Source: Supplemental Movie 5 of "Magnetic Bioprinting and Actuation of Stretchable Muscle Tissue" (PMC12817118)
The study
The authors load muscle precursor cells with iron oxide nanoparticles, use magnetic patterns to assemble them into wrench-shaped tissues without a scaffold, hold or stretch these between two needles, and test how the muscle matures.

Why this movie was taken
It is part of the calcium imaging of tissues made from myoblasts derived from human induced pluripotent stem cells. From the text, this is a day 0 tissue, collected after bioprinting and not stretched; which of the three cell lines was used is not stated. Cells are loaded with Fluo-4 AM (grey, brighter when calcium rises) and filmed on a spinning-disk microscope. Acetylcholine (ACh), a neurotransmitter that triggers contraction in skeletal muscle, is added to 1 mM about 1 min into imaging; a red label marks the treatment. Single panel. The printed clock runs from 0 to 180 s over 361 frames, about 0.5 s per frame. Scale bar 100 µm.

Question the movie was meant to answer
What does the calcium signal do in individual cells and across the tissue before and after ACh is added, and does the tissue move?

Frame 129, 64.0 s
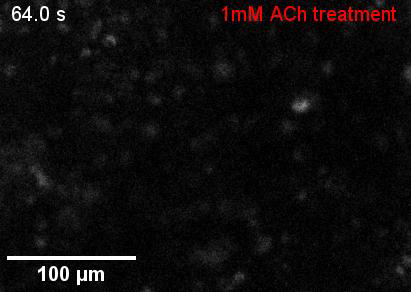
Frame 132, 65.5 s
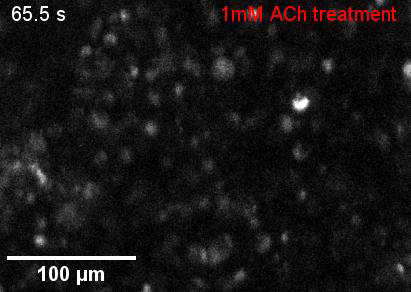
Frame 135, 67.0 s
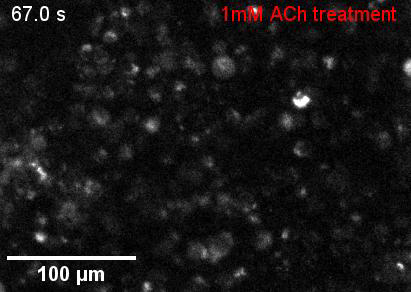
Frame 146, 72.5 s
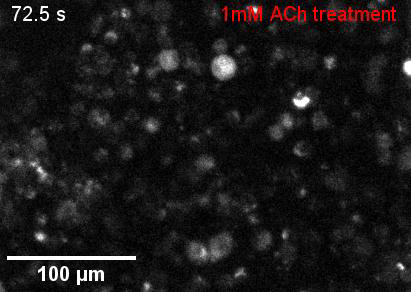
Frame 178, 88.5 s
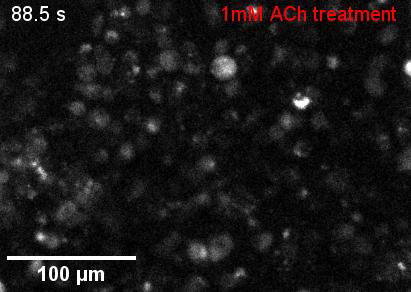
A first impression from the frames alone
Response onsets run from right to left, while the push reached every cell at once. By the notes, responders in the left third start about 6 s later than those in the right third. Cells near the right edge and in the centre are already bright at 72.5 s, while several upper-left and lower-left cells emerge only from about 78 s. The displacement was simultaneous everywhere, so a common mechanical trigger would not by itself produce this order. Arrival of ACh from one side is the simplest inference. A relayed signal such as released ATP, or regional differences in cell state, would also fit. The order is the best internal evidence here that a chemical rather than mechanical stimulus set the timing.

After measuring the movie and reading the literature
Right-hand cells answer acetylcholine before left-hand cells
After acetylcholine was pipetted onto one freshly printed human muscle tissue, cells in the right of the view tended to brighten about five seconds before those in the left; uneven arrival of the drug is the simplest cause, but the movie cannot test it.

The tests that would settle the cause come first, because they are missing: no vehicle addition, no dye in the acetylcholine solution and no addition from the other side exist in this set. What follows is one tissue in one movie.

The order itself is real. Of 53 well-measured sites, all 15 in the left third reached half their rise later than the right-third median, as did 16 of 22 in the centre. Before 71 s, 12 of 16 right sites had begun, against 8 of 22 in the centre and 1 of 15 on the left. Median start was 75.3 s left and 70.2 s right. Column averages made without picking cells show the same delay, and merging close sites keeps it.

It is a tendency, not a front. Position explains 10-18% of the variation, left and centre are not separable, and sites 14 µm apart can differ by six seconds. Linear plane fits are weak, the half-rise test fails in the 28 brightest sites, and one of three sham windows gave a weak trend too.

The push struck the whole field in the same half-second frames, as the first reader said. But the tissue settled slightly more displaced on the right, the side that answered first. Local displacement correlates weakly with onset, though hardly once position is allowed for. Simultaneity thus removes only a uniform trigger with a fixed delay. It does not show that a chemical set the timing.

The Methods offer a plain cause: 60 µL of 5 mM acetylcholine added to 240 µL. Such a bolus must mix and enter the tissue; a rough diffusion estimate with an assumed constant gives lags of 5-8 s across the field. I put uneven arrival at 55%, regional cell state at 20%, graded mechanical input at 12%. Relay gets 8%: sites within 23 µm do resemble each other beyond the trend (29 pairs, p=0.01), which split cells or stray light could also produce, and nothing persists at longer range.

Neither other acetylcholine movie repeats the axis. Movie 6 is ordered vertically, after a recording gap and relocation; Movie 7 shows no consistent order while focus changes.

The paper reports frequency, bulk intensity and contraction, not onset order; Figures S19 and S33 were unavailable. Differing latencies to acetylcholine are known in endothelium. What remains new is a single, probably technical, example in young muscle tissue.

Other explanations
1. Regional cell state, depth or dye loading, about 20%. FOR: resting brightness falls to the right (rho -0.41) and cells vary greatly. AGAINST: baseline does not predict onset, and the x trend survives correction. Depth and receptor level not measurable.
2. Graded mechanical input, alone or through ATP, about 12%. FOR: settled displacement larger on the right, and onset correlates with local displacement (rho 0.29, p=0.04); no vehicle. AGAINST: that correlation falls to 0.11 once x is accounted for; the difference is about 0.6 µm; gross push simultaneous. The first reader's argument excludes only a uniform trigger with fixed delay.
3. Cell-to-cell relay (ATP, gap junctions), about 8%. FOR: after removing the x trend, sites within 30 px (23 µm) differ by a median 1.3 s against 2.8 s in shuffles (29 pairs, p=0.01; merged sites 26 pairs, p=0.01). One cell split in two or out-of-focus light could give the same. AGAINST: no such similarity beyond 40 px; product-moment correlation under 30 px is -0.13 (p=0.77); early sites in centre and right alike; 48 µm/s exceeds 9-23 µm/s of astrocyte waves, another cell type.
4. Chance, focus recovery or spontaneous firing, about 5%. AGAINST: shuffles, blocks, flat focus, 88 sites against 33-38 in control windows. FOR: one sham trend at p=0.04; single movie.

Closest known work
Nearest: PMC4836367 (opened, passages): ACh on intact endothelium; cells differ in latency, and the spread narrows as dose rises. Same: cell-by-cell latency over seconds. Differs: endothelium; sensitivity clusters, not a one-sided delay. Left as new: only a one-sided order in day 0 human myoblast tissue, seen once.
PMC5640625 (opened, passages): astrocyte waves, 9-23 µm/s, distal part by ATP diffusion. Same: spatially ordered onsets. Differs: point mechanical start, slower, other cells.
PMC6205812 (opened, passages): bone cells release ATP on mechanical stimulation and neighbours respond. Same: why vehicle matters. Differs: no ACh.
PMC5760720 (opened, passages): human stem-cell muscle bundles give a calcium transient to 10 mM ACh. Differs: bulk trace, mature; no spatial order in passages read.
PMC7712960 (opened, passages): iPSC myotubes with ACh receptors; no spatial order in passages read.
PMC3411769 (abstract only): solution-exchange speed limits agonist timing in patch clamp.

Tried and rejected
Slow left refocusing (contrast flat). Brightness or amplitude bias (partial correlation kept). Double-counted sites (trend kept after merging). Clean travelling front (scatter, low R2). Uniform push (graded). My first statement that neighbours share no residual timing: withdrawn, since absolute differences within 30 px are smaller than chance. Duplicate frames: none. Clean repeat in Movies 6, 7: not obtained. Ten literature searches gave no direct match.

